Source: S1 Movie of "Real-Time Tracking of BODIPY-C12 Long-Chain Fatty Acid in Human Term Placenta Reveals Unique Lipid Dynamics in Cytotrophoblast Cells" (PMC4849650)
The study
The authors add a fluorescent long-chain fatty acid analogue, BODIPY-C12, to living explants of human term placenta and to isolated placental cells, and follow its uptake and processing by confocal microscopy.

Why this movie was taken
It is a live recording of one untreated explant (no inhibitor mentioned) given 2 µM BODIPY-C12 at 37°C. Green is BODIPY-C12. Red is LipidTOX Deep Red, a neutral lipid stain that marks lipid droplets, added 30 min before the fatty acid. Yellow means overlap of the two. In matching still images, dark round holes are unstained nuclei. Single panel; the drawn dashed line marks the interface between syncytiotrophoblast (outer layer, facing maternal blood) and cytotrophoblast (layer beneath it); the sides are not labelled in the frames. The clock (min:sec) runs from 00:00 to 30:00. Methods give one image per 20 s, but the file has 181 frames, so about 10 s per frame; the true interval is unsure. 60× objective; scale bar 5 µm.

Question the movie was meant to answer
Where in the tissue does the added fatty acid appear over 30 min, and does it overlap with neutral lipid droplets?

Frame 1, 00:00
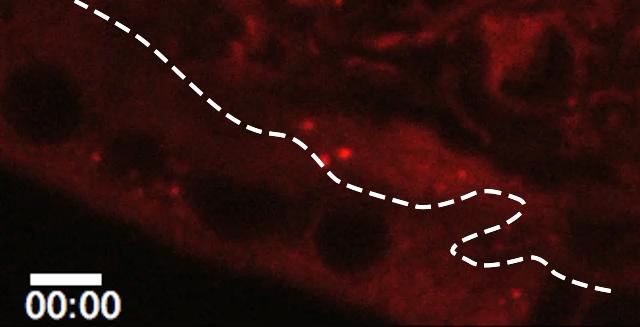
The villus surface is a two-layered barrier that fatty acids must cross to travel from maternal blood to the fetus. The outer syncytiotrophoblast is a continuous multinucleated cytoplasm. Beneath it lie mononucleated cytotrophoblasts, which at term form an incomplete layer and replenish the syncytium by fusion, and then the stroma and fetal capillaries. In trophoblast generally, long-chain fatty acids entering across the microvillous membrane are bound by FABPs and activated to acyl-CoA. They can then be oxidised, built into phospholipids, stored as triglyceride in droplets or passed on. BODIPY-C12 will test which layer accumulates the fatty acid and whether it reaches droplets.

The sides are unlabelled, but the syncytiotrophoblast is probably the band bordering the dark, cell-free medium, since several unstained nuclei share its cytoplasm without visible boundaries. Cytotrophoblast would then lie across the dashed line, with the irregular structures deeper still probably stroma.

The tissue is at baseline: no BODIPY-C12 is detectable. LipidTOX marks a few puncta, probably pre-existing lipid droplets, with the brightest on the cytotrophoblast side of the interface and sparse ones in the syncytium. Both layers therefore seem to hold some neutral lipid already, although the diffuse LipidTOX haze may be membrane or background staining and is not evidence of storage.

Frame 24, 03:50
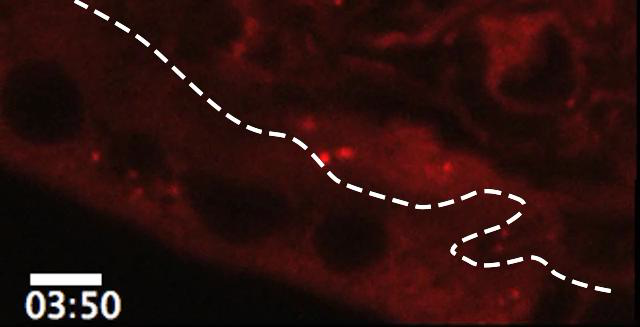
Neither trophoblast layer has accumulated detectable BODIPY-C12 by 03:50, and no signal has built up along the syncytial surface facing the medium. This could mean that the analogue has not yet been added or reached the tissue, or that early uptake is still below detection; the movie does not show when it was added. The lag therefore says nothing yet about transport speed.

The neutral lipid pool is stable overall but not static. The LipidTOX-marked pair beside the interface stays in place, the member nearer the dashed line becoming clearer by 01:20. Deeper in the presumed cytotrophoblast, a punctum holds its position until about 02:30, then one lies roughly 1.5 µm away by 03:10. This is probably a droplet moving within the cell, perhaps along microtubules as in other cells, although a second droplet entering the focal plane would look the same. With no fatty acid signal yet, none of these changes can be read as new storage.

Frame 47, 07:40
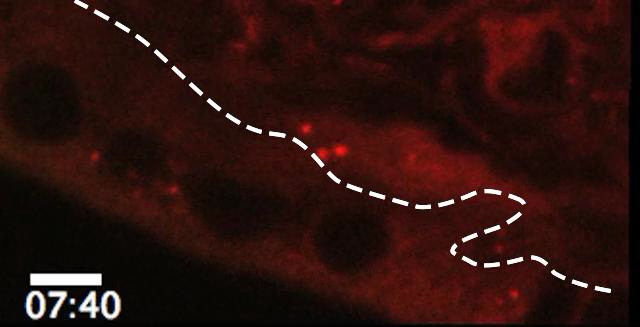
BODIPY-C12 appears to be entering the syncytiotrophoblast. From about 04:20 to 05:10 its signal rises above baseline in the cytoplasm bordering the medium, and by 07:40 it forms a faint band along the whole exposed edge, weaker deeper in the layer. The cytotrophoblast follows about 2 min later, with a rise from roughly 06:20 to 07:00 that by 07:40 is less than half that of the exposed edge. This order and gradient fit entry across the microvillous surface and support the earlier assignment of sides. The signal is diffuse, so it may come from membrane-inserted, FABP-bound or already esterified analogue, which this movie cannot separate.

The fatty acid has not visibly reached droplets, because LipidTOX puncta in both layers show no matching signal. The droplet pair by the interface persists without merging. The mobile punctum in the cytotrophoblast sits about 1 µm nearer the stromal edge by 05:40, then fades and is lost there by 07:40. It probably moved out of focus, as several syncytial puncta also dim, so this is not evidence of lipolysis.

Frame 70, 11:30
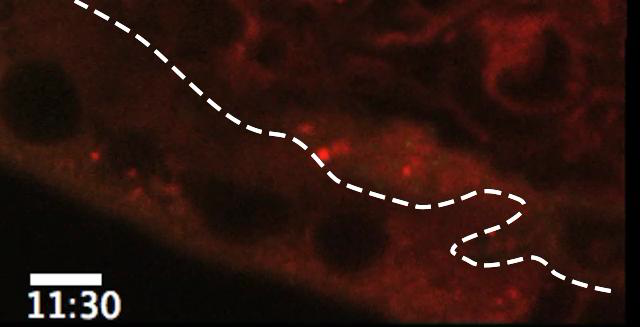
The cytotrophoblast is now accumulating BODIPY-C12 as fast as the syncytium or faster. The fatty acid signal strengthens slowly along the medium-facing syncytial cytoplasm, while the faint cytotrophoblast signal climbs more steeply and has gained about as much by 11:30. A first faint fatty acid punctum is just recognisable there, near the stromal edge. From about 08:10 very weak signal also rises in LipidTOX-bright stromal structures, above that in the dark spaces between them. This order fits passage inward through the syncytium, but entry at damaged edges or between layers is not excluded. Retention in the cytotrophoblast probably reflects binding, activation or incorporation into membranes, which this movie cannot separate.

No LipidTOX punctum convincingly carries fatty acid, so droplet storage is still not evident. By 08:20 a LipidTOX punctum appears in the cytotrophoblast, the dimmed cluster near a syncytial nucleus returns, and the interface pair swaps relative brightness. Such simultaneous changes in both layers suggest a brief focal shift rather than new droplets. The cytotrophoblast punctum stays nearly still until 09:40, then is about 2 µm away by 10:50, mostly after 10:10. If it is one droplet, this stop-and-go movement fits motor-driven transport.

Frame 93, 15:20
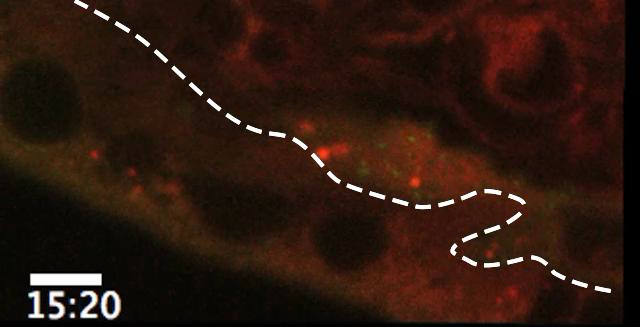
The cytotrophoblast is now concentrating BODIPY-C12 into discrete compartments. Several faint fatty acid puncta become recognisable in the cell beside the interface by about 12:20 to 13:10, and by 14:00 to 15:20 they are distinct, two of them about 1 µm apart near its stromal edge, over a brightening diffuse signal. The syncytium also gains signal along its medium-facing cytoplasm, but there it stays diffuse apart from one weak patch just beneath the interface. The layers therefore seem to handle the analogue differently, with stronger local retention in the cytotrophoblast, although supply from the syncytium is not shown directly.

Most of these puncta lie apart from the bright LipidTOX droplets. They could be small nascent droplets with too little LipidTOX to see, ER sites of esterification, mitochondria or endosomes. Loading of an existing droplet may also be starting: from about 13:50 the mobile cytotrophoblast droplet gains fatty acid signal at its own position, reaching about three times its earlier contrast with the cytoplasm by 15:20 while its LipidTOX does not fall. This probably marks early entry into stored neutral lipid.

That droplet drifts about 1 µm towards the interface, mostly by 14:00, while the interface pair stays in place.

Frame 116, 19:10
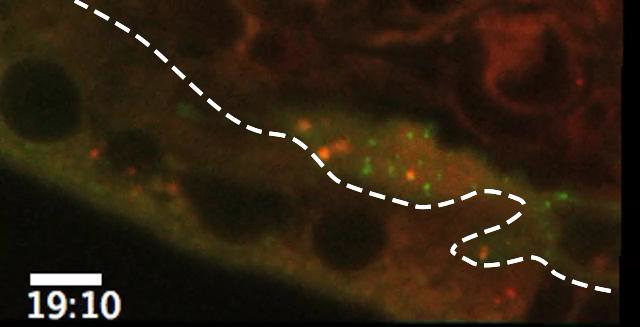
The cytotrophoblast is loading BODIPY-C12 into more compartments, and its existing lipid droplets are among them. Several fatty acid puncta persist near their earlier sites and brighten gradually, most clearly after 17:20, which fits accumulation in place. Others become distinct in the cytotrophoblast region beyond the fold from about 16:40, so the behaviour is not confined to one patch.

The mobile LipidTOX droplet keeps gaining fatty acid signal over its surroundings, nearly doubling between 15:20 and 19:10, and the main interface droplet follows from about 16:50. LipidTOX in both stays steady, and the gain exceeds that of the nearby cytoplasm, so fading stain or brighter background does not explain it. This probably reflects esterified analogue joining stored neutral lipid. Many fatty acid puncta still lack visible LipidTOX, so at least two pools remain, with identities unresolved.

The syncytium gains diffuse signal along its medium-facing edge, and two weak foci strengthen there, one beneath the interface and one beside the droplet cluster near a nucleus. The LipidTOX droplet between the syncytial nuclei shows no gain of its own. Droplet loading therefore appears stronger in the cytotrophoblast. The mobile droplet moves about 0.7 µm away from the interface.

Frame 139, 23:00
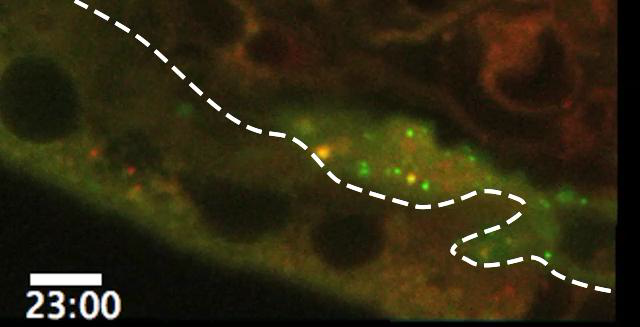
The cytotrophoblast is still taking BODIPY-C12 into its neutral lipid stores, and the evidence for droplet loading is now stronger. The formerly mobile droplet stays within about 0.5 µm of its place as its fatty acid signal rises to match LipidTOX by 21:40 to 22:20; the main interface droplet follows. This probably reflects esterification into triglyceride. LipidTOX holds steady in these two droplets and in the surrounding cytoplasm, so bleaching is unlikely to create the shift. It falls at the interface droplet's partner, at a spot near the tapered end of the cell and at one syncytial droplet, which could be focal drift or lipid turnover.

Neighbouring LipidTOX-poor puncta also brighten without merging with that droplet, one only about 1 µm away, so the two pools remain distinct. Diffuse signal rises too, including inside the fold, where another punctum appears near the interface from 21:40.

The syncytium gains diffuse signal, but the LipidTOX droplets between and beside its nuclei still show little overlap. Its two fatty acid foci, beneath the interface and beside the nuclear droplet cluster, brighten further but stay much weaker than those in the cytotrophoblast. Deeper, the walls of a capillary-like profile and other stromal structures are gaining signal, so the analogue is not confined to trophoblast.

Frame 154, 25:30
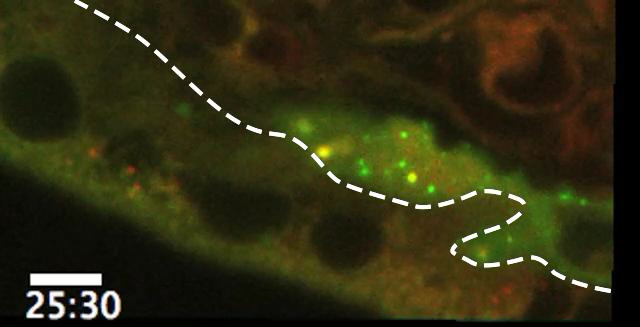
The cytotrophoblast continues to channel BODIPY-C12 into its neutral lipid droplets while its total load rises. The droplet by the interface and the formerly mobile one stay in place and brighten until their centres reach the top of the recorded range, the mobile one by about 24:00 and the other by about 25:10. This fits continued esterification into stored triglyceride, but any further gain in their centres can no longer be read. A fainter LipidTOX-marked spot within the fold also gains fatty acid, and the spot near the tapered end of the cell becomes fatty acid-dominated as its LipidTOX stays weak, so loading is probably not limited to two droplets.

The LipidTOX-poor puncta remain separate and mobile. The one beside the loaded droplet fluctuates in position, then ends about 1.5 µm away instead of 1.1 µm, giving no sign of fusion. The punctum near the interface beyond the fold dims after 24:40 and is lost by 25:30, while diffuse signal there rises. It probably left the focal plane; release of its contents is possible but not shown.

The syncytium is now gaining far more slowly than the cytotrophoblast along its medium-facing edge. Its droplets between the nuclei remain almost free of fatty acid signal, although the focus beside them persists. The stromal structures keep brightening.

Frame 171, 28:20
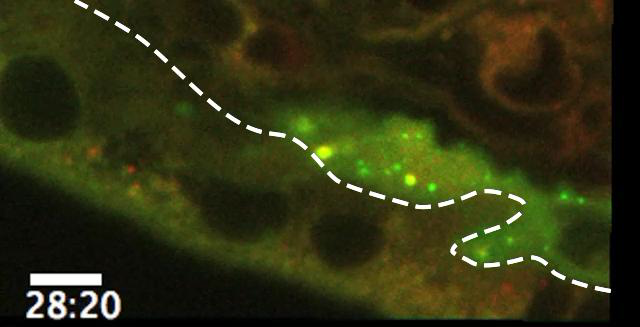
The cytotrophoblast keeps accumulating BODIPY-C12, most clearly in its diffuse signal, which shows no plateau. Both loaded droplets stay within about 0.2 µm of their positions and remain strongly marked by fatty acid and LipidTOX. Their centres are already at the top of the recorded range, so neither continued filling nor a halt can be read from them; they look larger, but saturation alone would broaden them and LipidTOX shows little matching increase, so growth is not established. Rising diffuse signal shows that the cell's uptake still exceeds its losses.

LipidTOX-poor puncta keep moving without fusing with the droplets. By the stromal edge, the brighter of two neighbouring puncta dims while the weaker one strengthens, leaving a similar pair about 1 µm apart by 28:20. Both sites have been occupied on and off since about 13:10, so the pair probably shifts through focus rather than arising by fission. The punctum beside the loaded droplet fades at 27:20 and returns by 27:50, so brief losses here probably reflect movement through focus. A faint spot also reappears beyond the fold, which, if the same one, weakens the idea of content release.

The syncytium's droplets between the nuclei stay mostly LipidTOX-only, so the layers still differ in droplet loading, while its separate fatty acid focus stays bright. Stromal structures continue to gain signal.

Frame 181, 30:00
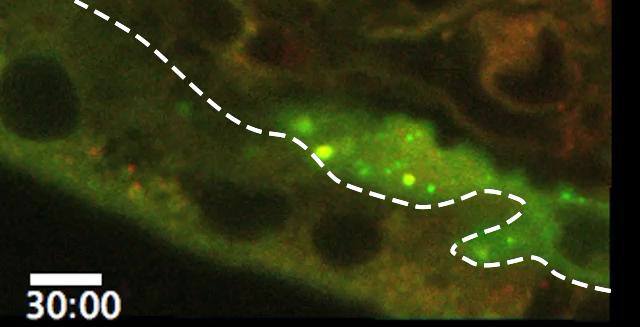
The cytotrophoblast ends the recording as the main site of BODIPY-C12 retention in this field, holding it in diffuse form, in LipidTOX-marked droplets and in separate LipidTOX-poor compartments. Its diffuse gain since the start is about twice that of the medium-facing syncytial edge and is still rising. The two loaded droplets stay in place with strong overlap, and the nearby punctum remains about 1.6 µm from one of them, so the pools have not merged.

The two puncta by the stromal edge move from about 1 to 0.7 µm apart, mostly by 28:40, and one outshines the other by 29:30. They neither keep separating nor merge, so neighbours jostling through focus remains likeliest.

The syncytium keeps its diffuse signal and a few fatty acid foci, but its droplets between the nuclei still lack clear overlap. It probably takes up and passes on fatty acid while storing less in droplets, although passage between layers was never seen directly. The stroma has also gained clear signal, more than half the syncytial edge's gain in a capillary-like profile and still rising, so the analogue or a labelled product has reached cells beneath the trophoblast. Whether it crossed the barrier or entered at cut edges is not shown. Blocking acyl-CoA synthetase would test whether droplet loading requires esterification.

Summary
The villus barrier appears to handle fatty acid differently in its two layers: the syncytiotrophoblast faces the medium, while the underlying cytotrophoblast concentrates and stores more. The sides are unlabelled, but the order of uptake and the layout of a companion wide-field movie support this assignment. At 00:00 both layers held LipidTOX-marked droplets but no detectable BODIPY-C12. Fatty acid rose along the syncytial edge from about 04:20 to 05:10, in the cytotrophoblast from about 06:20 to 07:00, and in stromal structures from about 08:10. The cytotrophoblast had gained as much as the syncytial edge by 11:30. Fatty acid puncta, mostly LipidTOX-poor, were recognisable there from about 12:20 to 13:10. Existing droplets began to gain fatty acid at about 13:50 (the mobile one) and 16:50 (by the interface), and overlap was strong by 21:40 to 22:20; their centres saturated at about 24:00 to 25:10, so later filling cannot be read. By 30:00 the cytotrophoblast's diffuse gain was about twice that of the syncytial edge, without a plateau. The syncytium kept diffuse signal and a few foci, and its droplets between the nuclei stayed largely fatty acid-free. In related work, cytotrophoblast cells rapidly esterify BODIPY-labelled fatty acid and form triglyceride-containing droplets (PMC5322316), but this movie shows location, not chemistry.

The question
The movie answers this largely. BODIPY-C12 appears first along the medium-facing syncytiotrophoblast (by 07:40), then more strongly in the cytotrophoblast, as diffuse signal and puncta, and more weakly but clearly in the stroma, including a capillary-like profile. It does overlap with neutral lipid: two cytotrophoblast droplets go from LipidTOX-only to strong overlap (22:20 onward), with fainter ones following. Their LipidTOX stays nearly steady, so stain fading does not explain the shift. Overlap is incomplete, because many fatty acid puncta lack visible LipidTOX and several syncytial droplets lack clear fatty acid signal. Focal drift and saturation limit the comparison. The companion movie repeats the cytotrophoblast droplet loading at several sites and shows signal in stromal vessels, although its focal plane moves. The route into the cytotrophoblast and stroma, and release into fetal blood, remain unproven.

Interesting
1. The cytotrophoblast ends brighter than the layer nearer the medium, while stroma also gains signal. Stronger activation or esterification could make the cytotrophoblast a sink, since acyl-CoA synthetases trap fatty acid and drive uptake in other cells (PMC3467455), yet it does not stop analogue reaching deeper tissue. I am confident of the difference here, but not of its cause or generality: in the companion movie the medium-facing zone stays at least as bright as the deeper trophoblast. Test with acyl-CoA synthetase or DGAT inhibitors, layer and endothelial markers, perfused tissue and lipid extraction.

2. LipidTOX-poor puncta stay apart from loaded droplets, one only 1 to 1.6 µm away. They could be nascent droplets, mitochondria, endosomes or ER sites. Their separateness is fairly clear; their identity is unknown. Test with organelle markers, perilipin staining and faster z-stacks.

3. Droplets within one cell follow different courses. One interface droplet loads while its partner, bright at 00:00, fades through the recording and is barely evident by 25:30; a nearby LipidTOX spot becomes almost fatty acid-only. Because LipidTOX holds in the loaded droplets and cytoplasm, general bleaching is unlikely; fusion, lipid turnover or focal loss remain. Confidence is low. Test with z-stacks, a second droplet marker and lipase inhibition.

